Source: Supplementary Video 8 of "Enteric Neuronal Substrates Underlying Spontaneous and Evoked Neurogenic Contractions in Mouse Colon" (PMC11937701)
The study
The authors image calcium in genetically defined myenteric neurons together with tissue movement in unparalysed, ex vivo whole mouse colon, with and without various stimuli.

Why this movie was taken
It records nitrergic neurons while the lining (mucosa) of the proximal colon is stimulated with a brush. The colon is from a Nos1-GCaMP6f adult mouse, in which Nos1-expressing neurons carry the calcium sensor GCaMP6f (greyscale, brighter when calcium rises). The field is the middle colon, slit open and pinned flat, mucosa down; proximal (oral) is left, distal (anal) right. Widefield, 20x objective, 35-37 °C. Methods: 2-minute recordings at 20 frames per second; five brush strokes over about 5 s, starting 30 s in (25% into the video). The file's playback rate may differ. Single panel; no clock or scale bar is visible. The strip below the image appears to be a progress bar. The caption does not mention motion stabilisation, so tissue may shift or leave focus.

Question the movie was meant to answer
How, if at all, do nitrergic neuron fluorescence and tissue position change over the recording, relative to the brush stimulation?

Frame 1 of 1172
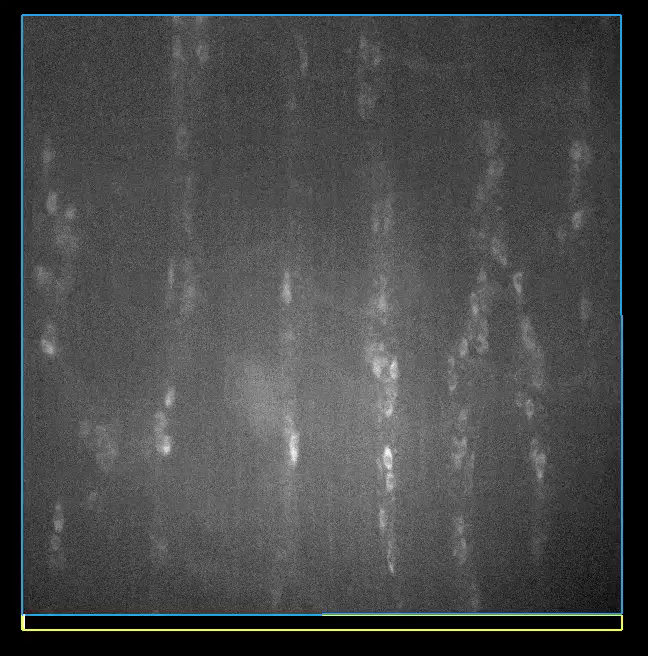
The Nos1 neurons here lie in the myenteric plexus, the nerve network between the circular and longitudinal muscle layers. Their cell bodies sit in ganglia drawn out as narrow rows running around the gut's circumference, at right angles to the oral-anal axis. One row forks between mid-field and the anal side, as expected of a branching network. Several somata appear as bright rims around a darker centre, consistent with GCaMP6f being kept out of the nucleus.

From other work, many colonic nitrergic neurons are inhibitory motor neurons that release nitric oxide to relax muscle, often projecting anally; others are descending interneurons. Tonic firing of the motor neurons restrains the muscle. Brushing the proximal mucosa should excite sensory endings, directly or through enterochromaffin serotonin, and send signals down these pathways to the mid-colon. With the muscle unparalysed, the movie can show whether these neurons' calcium changes before, during or after any contraction.

At this point, before the brush, the ganglia are spread across the field and a few somata stand out over dim neighbours. One frame cannot separate ongoing firing from differences in sensor expression or focal depth, so this serves as the baseline for fluorescence and position.

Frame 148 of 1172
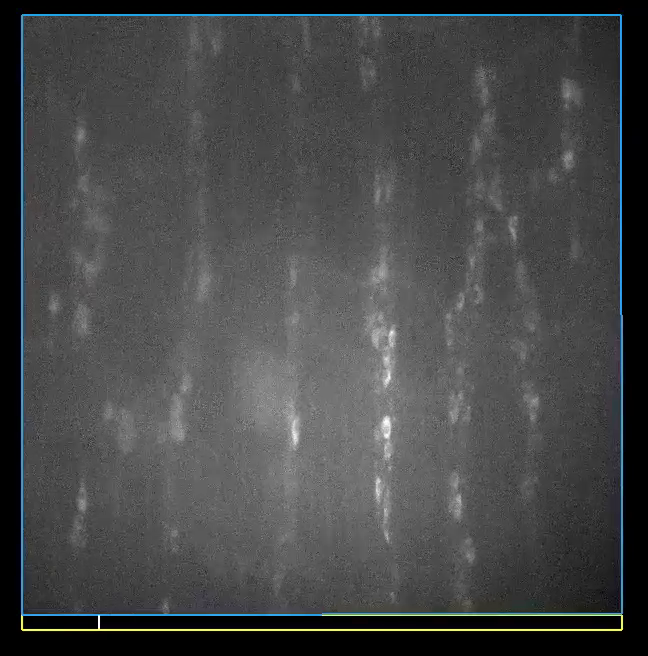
The mid-colon is already moving without stimulation: at about 15 s, the brush strokes are still to come, so this is spontaneous motor activity. The ganglia are carried back and forth around the circumference, then, late in the interval, the rows on the oral side shift anally and crowd toward the middle. The span between the most oral and most anal rows falls by roughly 7%, while cell spacing along each row barely changes. Real local shortening along the gut therefore accompanies the drift. Longitudinal muscle could produce this, but pull from contracting tissue outside the field could too.

The Nos1 neurons show no shared calcium rise with this movement. Instead, scattered somata brighten or fade separately: a few in the mid-field row are brighter late on, while one in the next oral row fades. This probably reflects asynchronous ongoing firing, although neurons moving through focus could mimic some of it. Any brush response must exceed this restless baseline.

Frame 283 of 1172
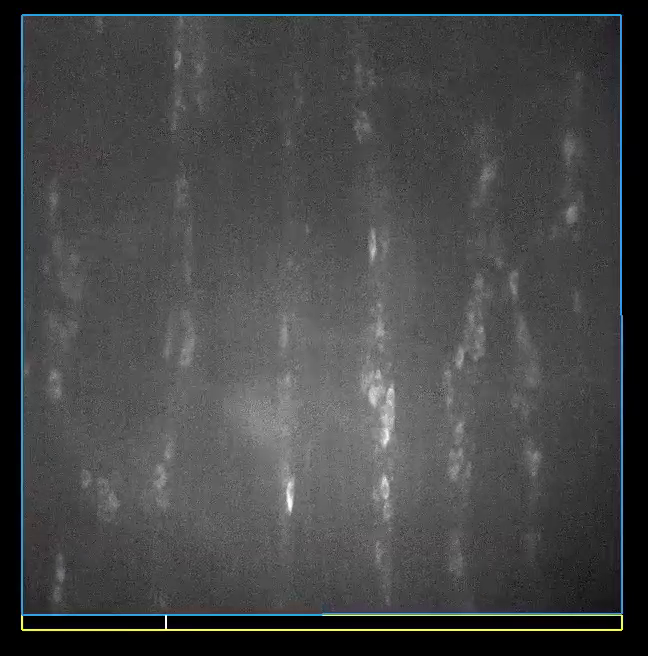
The mid-colon lengthens again along its axis before the brush is due, ending at about 29 s. The shortening first runs on until about 18 s, then reverses: the most oral ganglia move orally while the most anal ones barely shift, so the span between them ends about 6% wider, nearly undoing the earlier change. Most of this recovery comes in the second half of the interval. Probably the longitudinal muscle is relaxing, or pull from neighbouring tissue is easing. The whole plexus also swings around the circumference every 4–5 s, by roughly 6–9% of the field each time. Spacing along rows changes little, so the swings are probably driven by rhythmic circular contractions mostly outside the field rather than by shortening here.

The Nos1 neurons still act individually. One soma high in the mid-field row brightens markedly at the end beside an unchanged partner, which favours a real calcium rise over a focus shift, while a soma in the next oral row stays bright throughout. No shared rise accompanies the lengthening or the swings, so these frames do not link them to a collective nitrergic burst.

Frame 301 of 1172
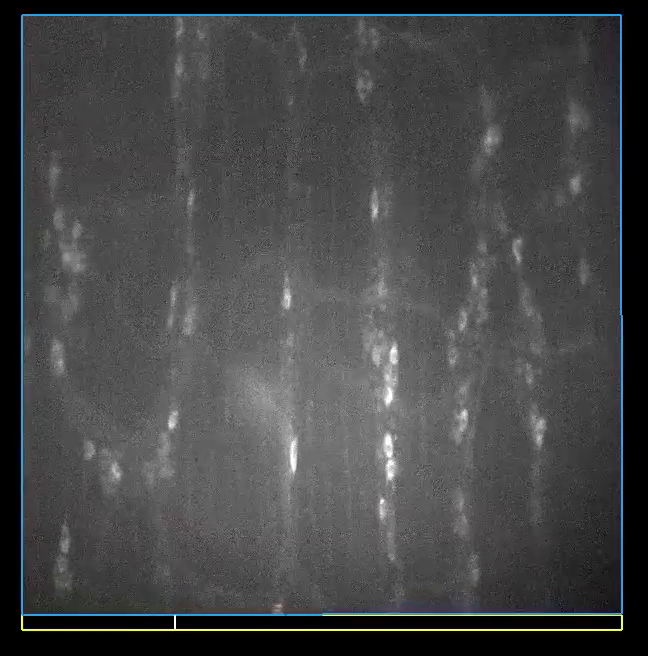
The Nos1 neurons now rise together for the first time, as expected if the proximal brush has recruited descending pathways. Until about 30.5 s, mainly single mid-field somata brighten. Then, within about 0.3 s, many somata brighten across nearly every ganglionic row. This is roughly 0.5-0.8 s after the nominal brush onset. Fine strands running between rows also become visible, probably axons with raised calcium in internodal bundles. Sharper focus could contribute, but some somata brighten strongly while the cluster beside them in the mid-field row stays dim, favouring a real, selective response.

The tissue moves mainly around the circumference, in a drift already under way before the brush. The axial span barely changes, so the calcium rise precedes any clear evoked contraction and is hard to explain as a reaction to one. Interneuronal relay or long descending axons could deliver such near-simultaneous input; responding motor neurons would be expected to release nitric oxide and restrain the muscle.

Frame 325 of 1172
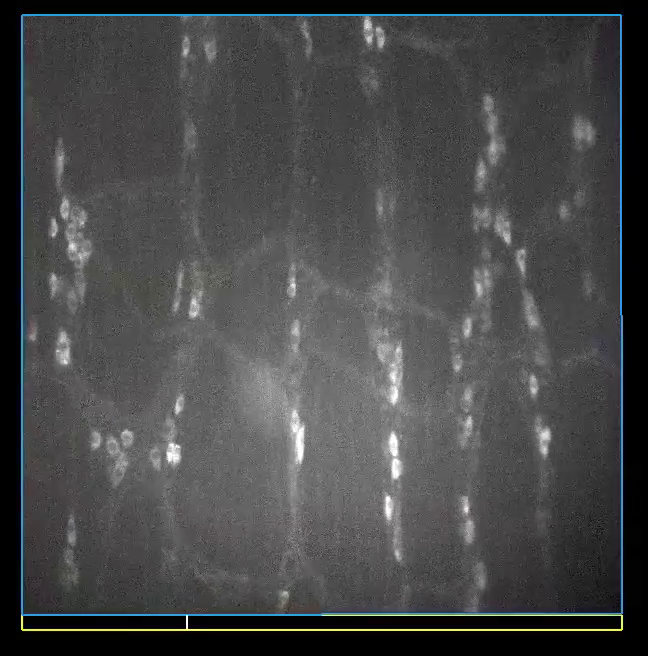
The nitrergic response widens about 3 s into the brush, just as the tissue's rhythmic movement nearly stops. A second set of Nos1 neurons joins at about 31.3 s, so by 33 s most somata, from the most oral row to the fork, are roughly 1.5–3 times brighter than before the brush. One neuron at the edge of the second-row ganglion flares late, from about 32.5 s. The response is selective: a touching neighbour of that neuron and a soma in the row oral to the fork hardly change, while a soma high in that same row and one in the most anal row fade. Rims and internodal strands sharpen too, but these steady neighbours show that refocusing adds little to the rise. The mixture may reflect inhibitory motor neurons and interneurons with different inputs.

The circumferential swings that carried the ganglia every few seconds before the brush almost cease from about 31 s, the speed falling to about a quarter of its baseline. Oral and anal ganglia drift only 1–2% apart around the circumference, and the plexus creeps about 1% anally without local shortening. Nitric oxide from inhibitory motor neurons restrains phasic colonic contractions in other work (PMC6416298), so the quiet probably reflects this volley, though calcium alone does not prove it.

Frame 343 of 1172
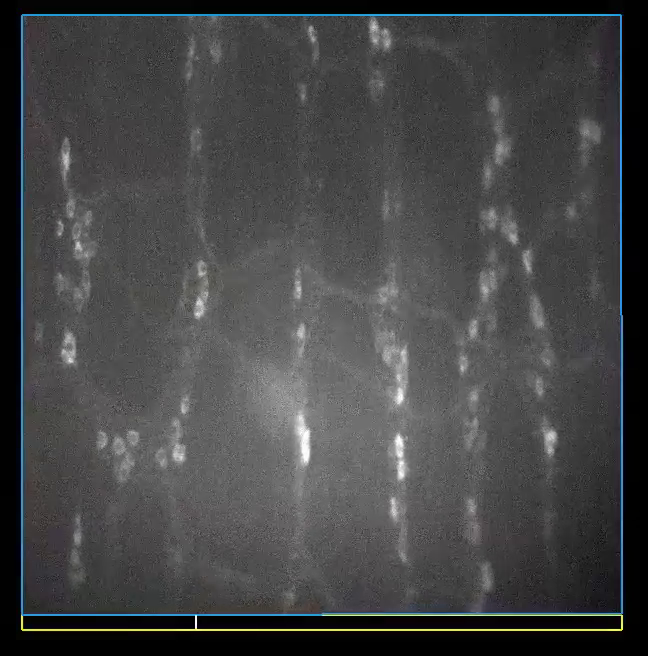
The nitrergic response begins to subside unevenly as brushing should be ending, at about 35 s, while the mid-colon remains unusually still. The neuron that flared beside the second-row ganglion loses roughly half of its rise within about 2 s, as GCaMP6f would report if a burst ended and calcium was being cleared. Several somata in the most oral row and the fork also dim. By contrast, the elongated neuron two rows oral to the fork and a pair in the row between them stay bright, a soma in the elongated neuron's row brightens late, and one second-row soma becomes clearer as a neighbouring one fades. Input therefore probably differs among Nos1 neurons.

The rhythmic circumferential swings stay suppressed, at roughly a tenth of their pre-brush speed, for as long as most responding neurons remain raised. That coincidence fits nitrergic restraint of the muscle. The whole plexus meanwhile creeps anally by about 1% of the field, with row spacing and spacing along rows steady, so the tissue is being carried rather than contracting locally. No clear evoked mid-colon contraction has appeared yet.

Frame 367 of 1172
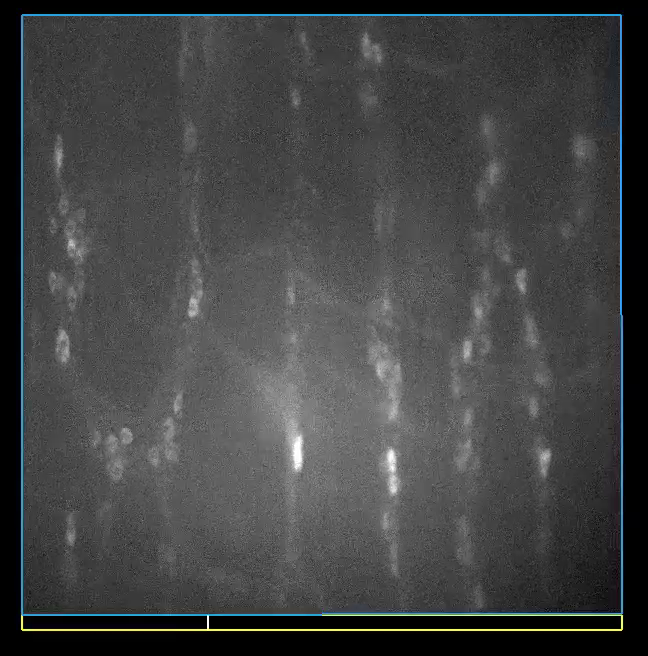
The nitrergic response decays after brushing should have ended, by about 37.5 s, and the tissue's phasic movement returns as it does. About half of the responding neurons have lost half of their rise by roughly 35.5 s. Somata two rows oral to the fork, and one just above the bright pair in the row oral to the fork, fade within about the first 1–1.5 s, while the internodal strands are still clear, so their calcium probably fell. Others hold: the elongated neuron, that bright pair, a second-row soma and a pair low in the fork's anal limb stay high. Continued firing or intrinsic excitability probably outlasts the input in these cells.

The circumferential swings, nearly absent for about 4 s, restart at about 35.6 s: ganglia swing one way by 2–3%, then back by up to 5%, leaving a net displacement of 3–4% anally but almost none orally. The slow anal drift also reverses at about 36.3 s and is more than undone. Spacing between and along rows barely changes, so the tissue is sheared and carried without clear local contraction. Waning nitrergic restraint would permit this return of movement, but the timing is only a correlation, and pull from outside the field explains the direction.

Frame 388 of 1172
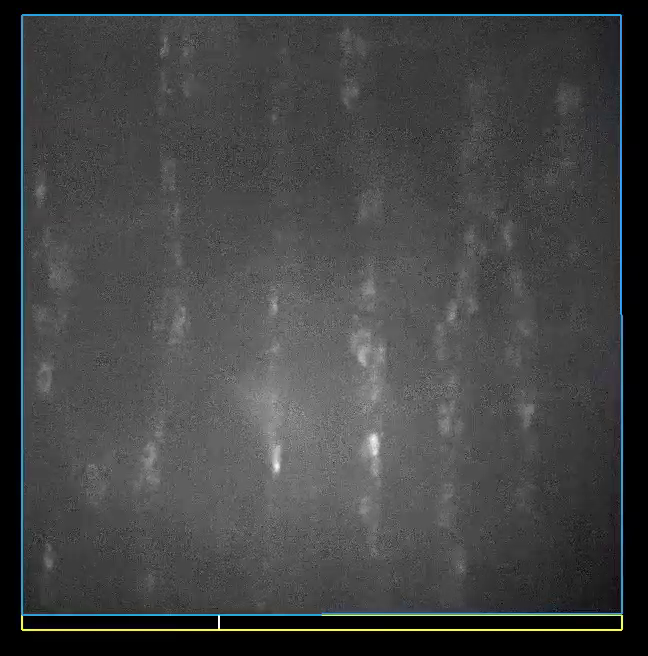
The collective nitrergic response has largely gone by about 39.7 s, and even the persistent neurons are separating. In the bright pair in the row oral to the fork, one soma fades early while its immediate partner stays bright. The elongated neuron one row farther oral dims more gradually. Such unequal decay probably means firing stops at different times. Rims and strands blur, but somata that never responded, in the second row and the row oral to the fork, hold their brightness, so most of the wider dimming is a real fall in calcium.

The colon moves strongly in two stages. Until about 39 s, oral and anal ganglia slide opposite ways around the circumference, a clear shear, and the rows between them spread 2–3% apart along the gut. Then, in the last 0.7 s or so, the whole plexus jumps about 3% of the field orally with little further change in axial span, probably pulled by muscle contracting further oral. Cell spacing also tightens by roughly 2–3% along the mid-field rows, but not along the oral limb of the fork. Weak circular contraction as nitrergic restraint wanes could cause this, though tissue tilting out of focus could mimic it.

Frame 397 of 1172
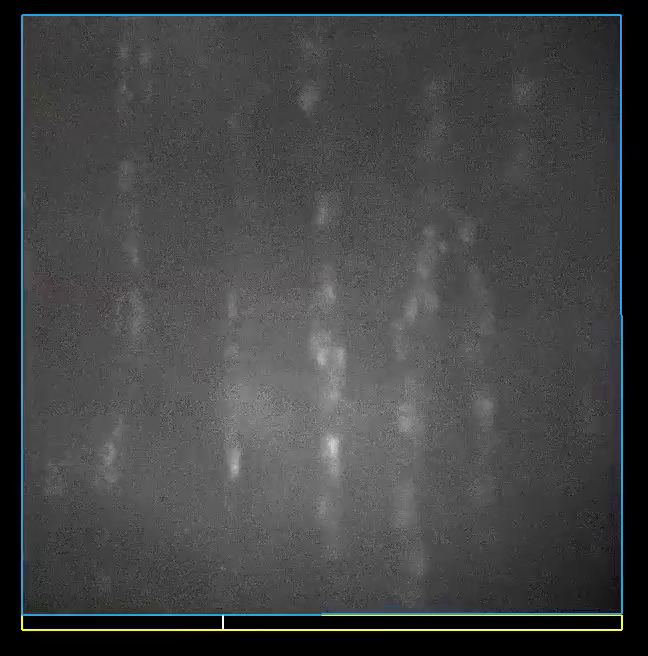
The mid-colon is now being hauled strongly toward the oral end, the largest movement so far, about 10 s after brush onset and 5 s after nominal brushing ended. The plexus travels 7–8% of the field in 0.9 s, continuing the oral jump just begun and quickening after the first 0.3 s. The rows move almost equally, so their axial span is preserved. Muscle contracting further oral probably pulls this segment, most likely as part of a brush-evoked neurogenic contraction: in the companion recording of this same field, brushing the distal mucosa was also followed by an oral haul of similar size, beginning 5–6 s after the nominal brush onset. Somata in the row oral to the fork also draw 1–2% closer around the circumference, suggesting weak circular shortening or tissue tilt.

No new collective calcium rise accompanies this first pull. The elongated neuron and the bright soma anal to it dim together as they blur, so defocus could explain their fading. One soma higher in that next row becomes slightly clearer instead, possibly independent activity. The haul follows the decay of the shared response here, but after the distal brush it came without any such earlier response, so release from that volley is not required for it.

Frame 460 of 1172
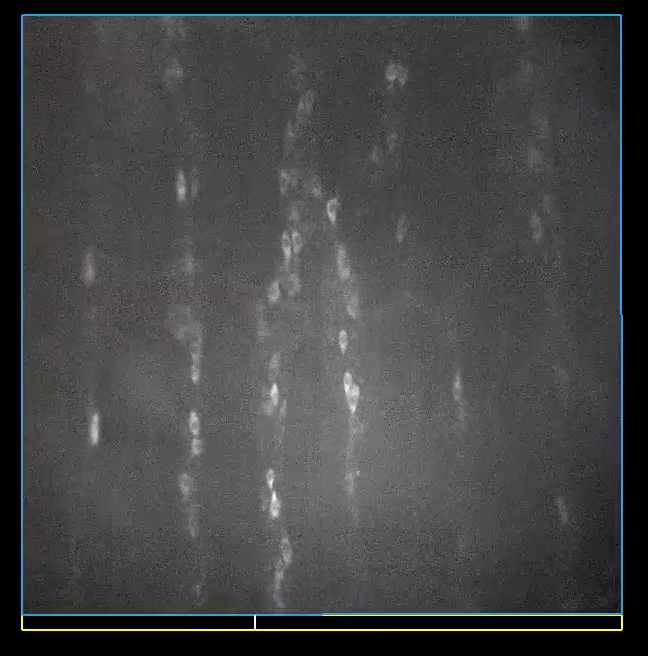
The mid-colon is hauled a further 25% or so of the field toward the oral end, carrying the most oral ganglia out of view and bringing new anal ones in. The pull is fastest at first, slows by about 44–45 s, holds for roughly 1 s, then yields about 2% anally by 47 s. Displacement far exceeds strain, but the segment is also stretched: the rows between the elongated neuron and the fork spread about 3–4% farther apart along the gut. This fits muscle further oral towing the tissue against resistance on the anal side.

A subset of Nos1 neurons switches on during the haul. From about 42–44 s, somata in the fork's oral limb, including two near its far end, and one near the middle of the anal limb brighten strongly, as does a soma two rows oral to the fork; others within the same rows barely change. Near the plateau one soma high in the row oral to the fork brightens beside an unchanged partner, then another flares in the fork's anal limb, while a neuron in the next anal row fades. Refocusing and better-lit positions add to the general brightening but not to these contrasts. In other work, some colonic nitrergic neurons start firing at motor-complex onset and others fall silent, probably interneurons and inhibitory motor neurons (PMC4639702); stretch could also excite some of these cells.

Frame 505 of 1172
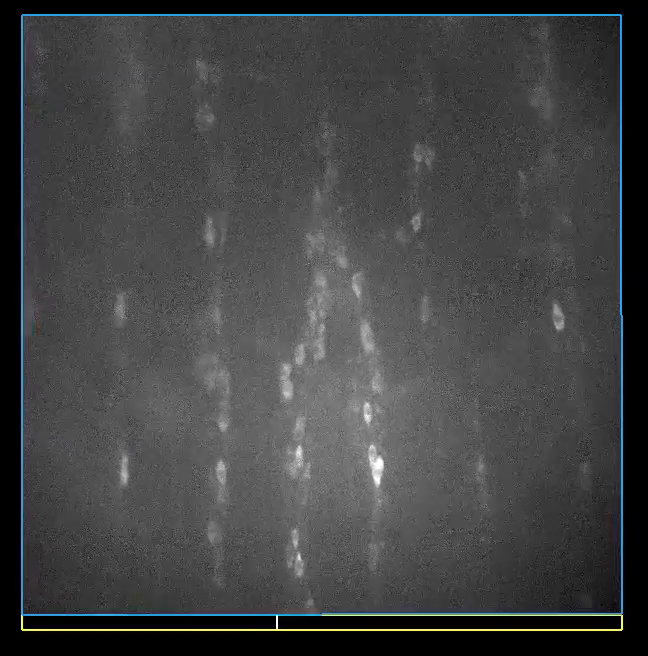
The oral pull on the mid-colon keeps easing, about 12–17 s after nominal brushing ended. The plexus moves roughly 4–5% of the field anally, recovering only a fraction of its earlier oral displacement: it creeps, nearly stalls axially, then moves about 3% in the last 0.8 s. Muscle further oral is probably relaxing, although anal tissue could also be pulling. Meanwhile the rows shift in one direction around the circumference, by about 7% of the field orally but nearly 15% anally. Because spacing along each row is little changed and the axial span narrows only 1–2%, uneven pull is shearing this segment without clear local contraction.

The Nos1 neurons show no network-wide response. One soma in the far-anal row brightens by about 50 s and stays bright beside dim neighbours. In the touching pair low in the fork's anal limb, one soma intensifies more than its partner, while a pair in the fork's oral limb fades around 49–50 s; later, a soma lower in that limb brightens. These opposite changes favour individual firing over refocusing, but cannot distinguish contraction-related, stretch-evoked and spontaneous activity.

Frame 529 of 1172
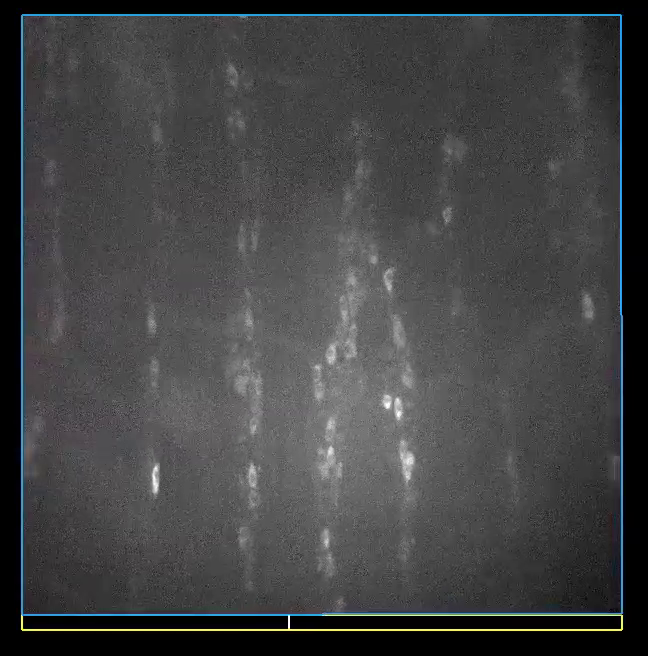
The mid-colon keeps relaxing back toward its pre-pull position, about 17–19 s after brushing nominally ended. The plexus moves another 5% of the field anally, bringing an oral row back into view, so about a third of the oral displacement is now undone. The return pauses briefly, then proceeds steadily, with axial span and spacing along rows little changed. This fits easing longitudinal pull from further oral rather than contraction here. Oral and anal ganglia first slide the same way around the circumference, then the anal ones reverse while the oral ones hold, partly undoing the earlier shear.

Individual Nos1 neurons still switch on and off separately. In the anal limb of the fork, a barely visible soma brightens progressively beside a neuron that was already bright. The elongated soma two rows oral to the fork brightens again from about 53 s after a blurred dip, while another in its row dims briefly and recovers. The brighter soma of the touching pair low in the anal limb and the far-anal neuron fade. Such opposite changes favour asynchronous firing over a shared reflex volley, although focus may contribute to the dip and the far-anal fading.

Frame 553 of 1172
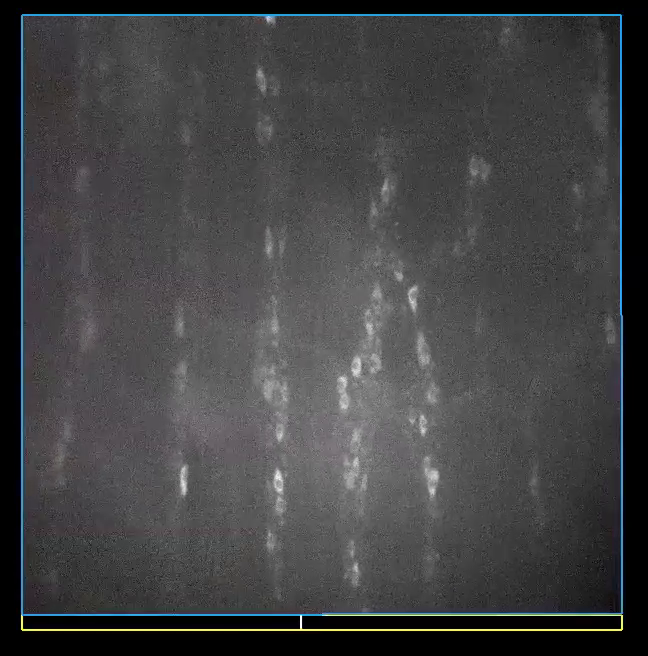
The mid-colon keeps returning anally, about 19–22 s after nominal brushing ended. The plexus moves another 4–5% of the field, quickest in the first second, so roughly half of the oral displacement is now undone. Oral rows travel farther than anal ones, narrowing the axial span by about 2%, probably because stretch between them is relaxing; slight longitudinal shortening would look similar. From about 55 s the anal rows also slide 3–4% around the circumference while the oral rows barely move. Spacing along the oral rows holds, so this is renewed shear without clear circular contraction there.

Several Nos1 neurons fall quiet one by one. In the adjacent pair in the anal limb of the fork, one soma fades early and almost disappears while its partner dims less. A neuron in the next anal row and another low in the fork's oral limb also fade. Nearby rims sharpen, so defocus is an unlikely cause; calcium is probably clearing after separate bursts. One soma in the row oral to the fork brightens meanwhile, although sharper focus may contribute. No shared volley accompanies the relaxation.

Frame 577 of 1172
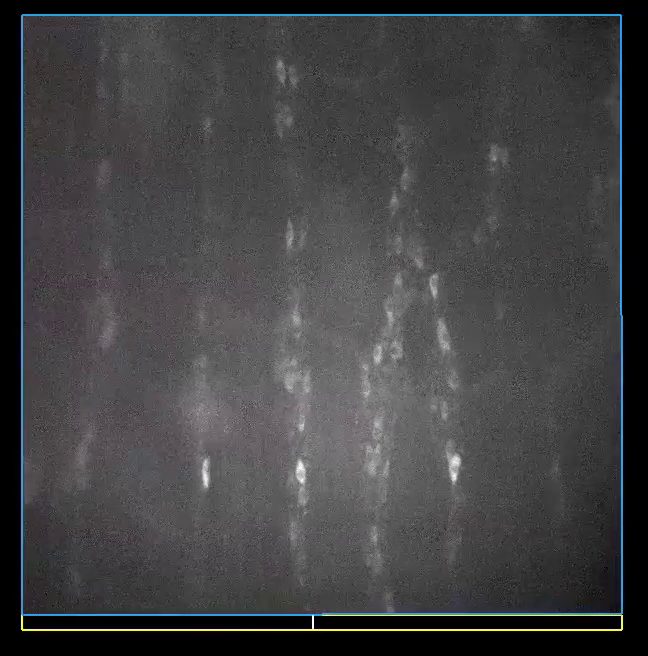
The mid-colon is still relaxing anally, about 22–24 s after nominal brushing ended, but the return is slowing. The plexus moves nearly 4% of the field, mostly in the first half of the interval, so somewhat more than half of the oral displacement is now undone. Rows travel together and cell spacing holds, so passive recoil as more oral longitudinal muscle relaxes remains likelier than contraction here. In the last second or so, all rows slide one way around the circumference, about 1% orally and 2% anally, adding a little shear.

The Nos1 neurons stay asynchronous. Two touching somata at the oral edge of the fork's oral limb fade within about 0.4 s, early, while the soma beside them keeps its crisp rim, so their calcium probably fell. A neuron two rows oral to the fork also nearly disappears, although the elongated soma farther along that row stays bright. The bright soma low in the anal limb of the fork intensifies despite softening focus, probably from renewed firing. Stretch release evokes no shared response.

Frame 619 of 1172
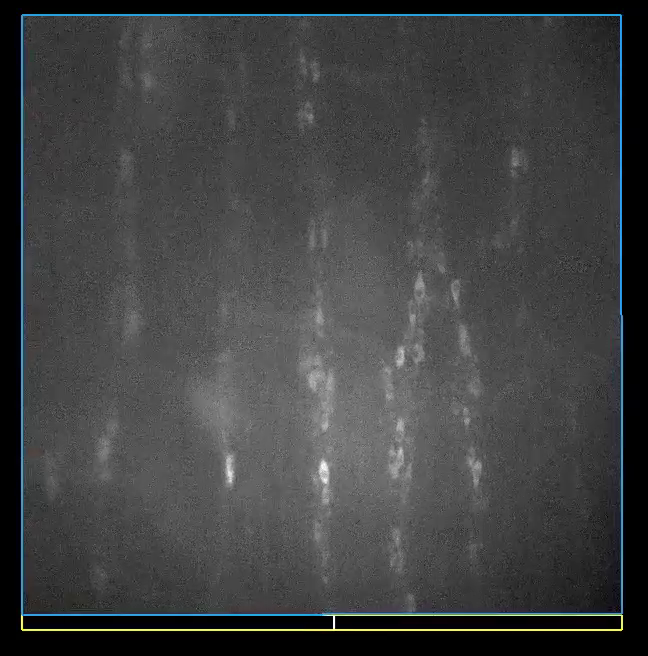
The mid-colon's anal recoil slows, then speeds up again, about 24–28 s after nominal brushing ended. The plexus moves only about 1% of the field anally over the first 2 s, then nearly 3% more, so roughly two-thirds of the oral haul is now undone. Axial row spacing barely changes, which still favours passive return. The renewed speed suggests that muscle further oral is relaxing in steps, or that anal tissue has begun to pull. Oral and anal ganglia end displaced about 1% in opposite directions around the circumference, a slight shear.

The Nos1 neurons still fire separately. The bright soma low in the fork's anal limb fades progressively from about 60.5 s, as if its burst has ended. Near the far end of the oral limb, a small soma brightens briefly around then. Later, one near the fork's junction brightens, although its sharper rim means focus may help. The elongated neuron two rows oral and the bright soma between them stay high, probably from sustained firing. The faster recoil brings no shared response.

